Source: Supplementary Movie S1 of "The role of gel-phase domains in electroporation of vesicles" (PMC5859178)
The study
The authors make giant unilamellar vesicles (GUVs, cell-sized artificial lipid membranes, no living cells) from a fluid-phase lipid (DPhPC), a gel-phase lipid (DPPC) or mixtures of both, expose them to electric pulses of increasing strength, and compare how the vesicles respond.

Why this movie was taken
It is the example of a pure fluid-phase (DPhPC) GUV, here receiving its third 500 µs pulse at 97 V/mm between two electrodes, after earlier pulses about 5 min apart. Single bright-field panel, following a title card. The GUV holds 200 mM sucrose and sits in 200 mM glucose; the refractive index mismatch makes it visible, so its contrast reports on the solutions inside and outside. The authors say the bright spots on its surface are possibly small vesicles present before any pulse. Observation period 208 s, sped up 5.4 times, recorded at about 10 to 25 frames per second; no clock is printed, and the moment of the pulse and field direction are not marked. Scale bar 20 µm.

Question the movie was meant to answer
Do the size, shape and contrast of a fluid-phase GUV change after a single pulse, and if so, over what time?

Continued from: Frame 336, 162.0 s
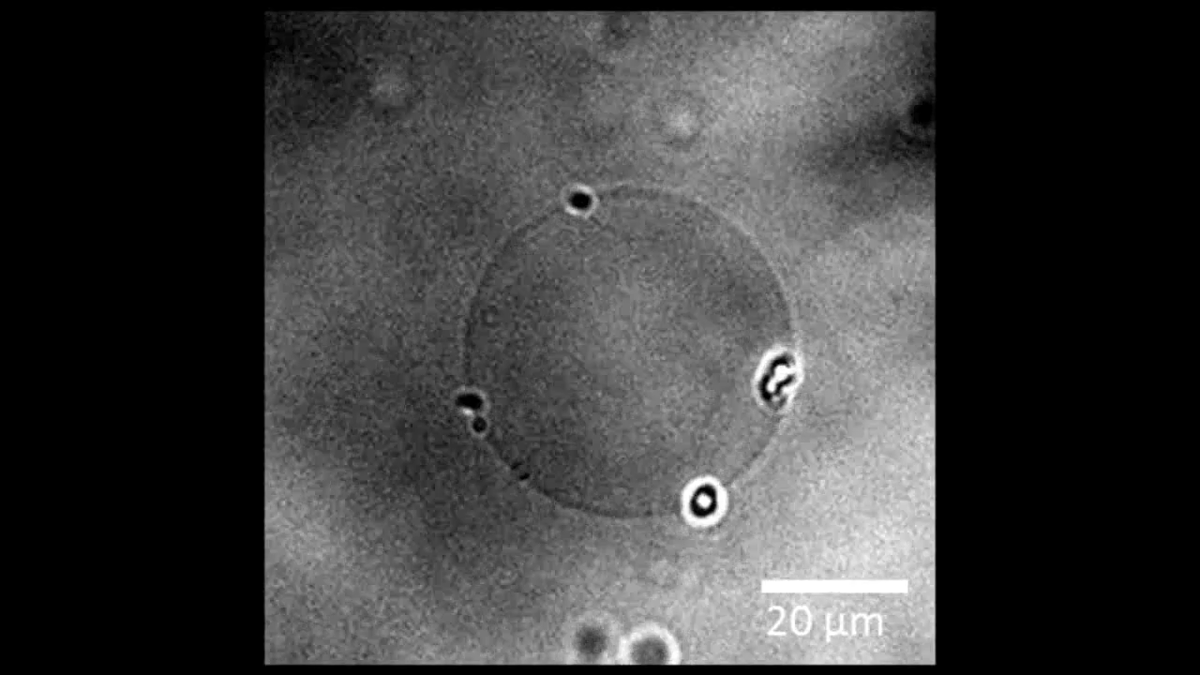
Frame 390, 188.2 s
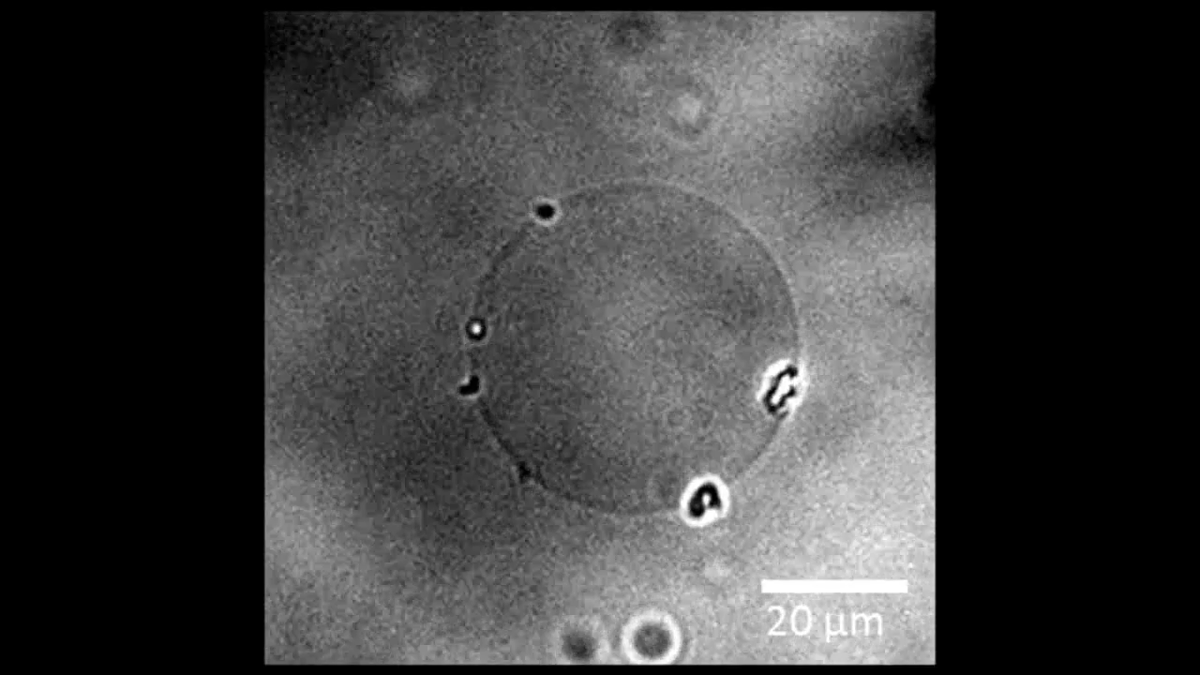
The GUV has settled into a smaller, stable state. Its diameter remains about 45.9 µm and its outline round, so the plateau now spans about 52 s, in which the rate before the gap would have removed nearly 3 µm. The interior is still faintly darker than the bath, with any further fading too small to separate from the uneven background. Freely open pores should keep eroding that sugar difference, so resealing becomes likelier than pores left open after tension relaxed, though slow exchange could still hide in this weak contrast.

The bilayer remains fluid and its attached bodies stay separate. On the anode-facing side, a small body reaches its darker neighbour, overlaps it for several seconds, then emerges beyond it and ends nearly 8 µm away. It is probably the same small vesicle sliding past without fusing, its centre turning bright as its height changes. The upper dark body slides about 5 µm toward the anode side, while the speck barely moves, which argues against uniform membrane flow. The lower rim body is lobed again, further favouring rotation.

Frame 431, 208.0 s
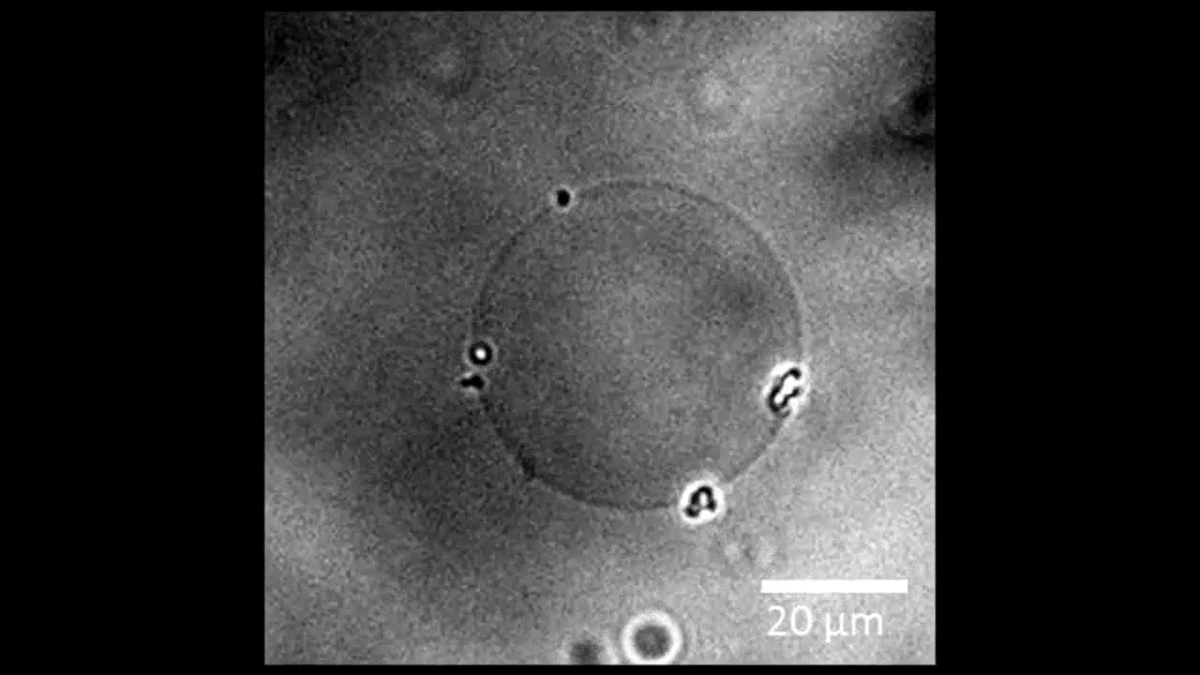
The GUV ends in a smaller, steady state. Its bilayer stays round and about 45.9 µm across, extending the plateau to roughly 72 s, over which the rate before the gap would have removed about 4 µm. Its interior remains faintly darker than the bath, by about a fifth of the pre-pulse difference, so some sugar difference probably persists. Together these favour a largely resealed membrane, though very slow exchange cannot be excluded.

The small bright-centred body returns to within about 4 µm of its dark neighbour without fusing, and the upper dark body reverses its slide by about 3 µm. These reversals fit diffusion along a still-fluid bilayer.

For this vesicle, then, shrinkage began within half a second of the pulse, slowed gradually and lasted at least 95 s, removing about 35% of the membrane area and 47% of the volume before stopping, probably during the unseen minute. Shape stayed near-circular apart from a brief local bulge. Contrast fell steadily alongside the shrinkage but never quite vanished, suggesting partial sugar exchange. Lipid loss is inferred from the shrinking area, since neither pores nor expelled lipid was seen clearly.

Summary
This GUV is a single fluid DPhPC bilayer enclosing sucrose in glucose, with no cytoskeleton or proteins to repair it. Before the pulse (15 to 29.0 s) it was round, about 57 µm across, and clearly darker than the bath. Between 29.0 and 29.5 s, just after the caption appeared, its diameter dropped by 0.5 to 0.8 µm and nearby bodies jumped. It then shrank smoothly, at a rate easing from about 0.12 to 0.05 µm per second, to 55.5 µm at 33.4 s and 48.3 µm at 124.3 s. After an unseen gap of about a minute it was 45.9 µm and did not change further to 208 s.

The vesicle lost about 35% of its area and 47% of its volume while staying nearly round. Probably the pulse opened pores, tension drove solution out, and lipid left the main bilayer until the pores closed or tension relaxed. Contrast fell in parallel, suggesting that sugars also exchanged. Pores and lipid expulsion were not seen directly.

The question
The movie answers this clearly for size, well for shape, less firmly for contrast. Size changed strongly: shrinkage began within half a second of the pulse, lasted at least 95 s, and had stopped by 135.9 s; the gap hides when. Shape stayed near-circular (16.9, 124.3 and 208 s), apart from a cathode-facing bulge and straight flank at about 77 to 84 s; millisecond deformation would fall between frames. Contrast was unchanged at 33.4 s, then fell to about three quarters of its pre-pulse value at 68.7 s, two fifths at 117 to 124 s and a quarter at 136 s, and stayed near a fifth to a quarter thereafter. A focus shift at 91 to 94 s caused no jump, but uneven illumination and the shorter light path through a smaller vesicle make these values approximate. One vesicle, already pulsed twice and without an unpulsed control, cannot show how general this is. In the paper's gel-phase DPPC movie at 595 V/mm, the vesicle faded but kept its diameter near 46 µm, so fading need not bring shrinkage.

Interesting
1. Most of the missing lipid is unaccounted for. About 3,600 µm² of membrane disappeared, enough for roughly 45 single-walled vesicles 5 µm across, yet only a handful of bodies are visible. Lipid may have packed into multilayers, tubules or particles too small to see, or lie out of focus. I am fairly sure of the mismatch, not its cause. The authors took confocal images to demonstrate lipid loss; following labelled lipid through one pulse could locate it.

2. After the pulse, bodies lined the cathode- and anode-facing sides (124.3 and 208 s), where the field charges the membrane most. They could mark lipid expulsion, or older vesicles drifting into focus. A faint notch near the lower rim can be followed from before the pulse, so at least some bodies are old; I am unsure about the rest. Reversing polarity, with labelled membrane imaged before and after, would test this.

3. Shrinkage slowed gradually for over a minute, then stopped with some contrast left. Other neutral GUVs reseal visible pores in about 10 ms (PMC6544639), whereas leaks that lose contrast over 1 to 2 minutes are reported in charged vesicles (PMC8188222). Long-lived pores may close once tension or excess area is spent. The plateau is firm, the mechanism speculative. Adding a membrane-impermeant dye at different delays would time resealing, and micropipette aspiration would test tension.

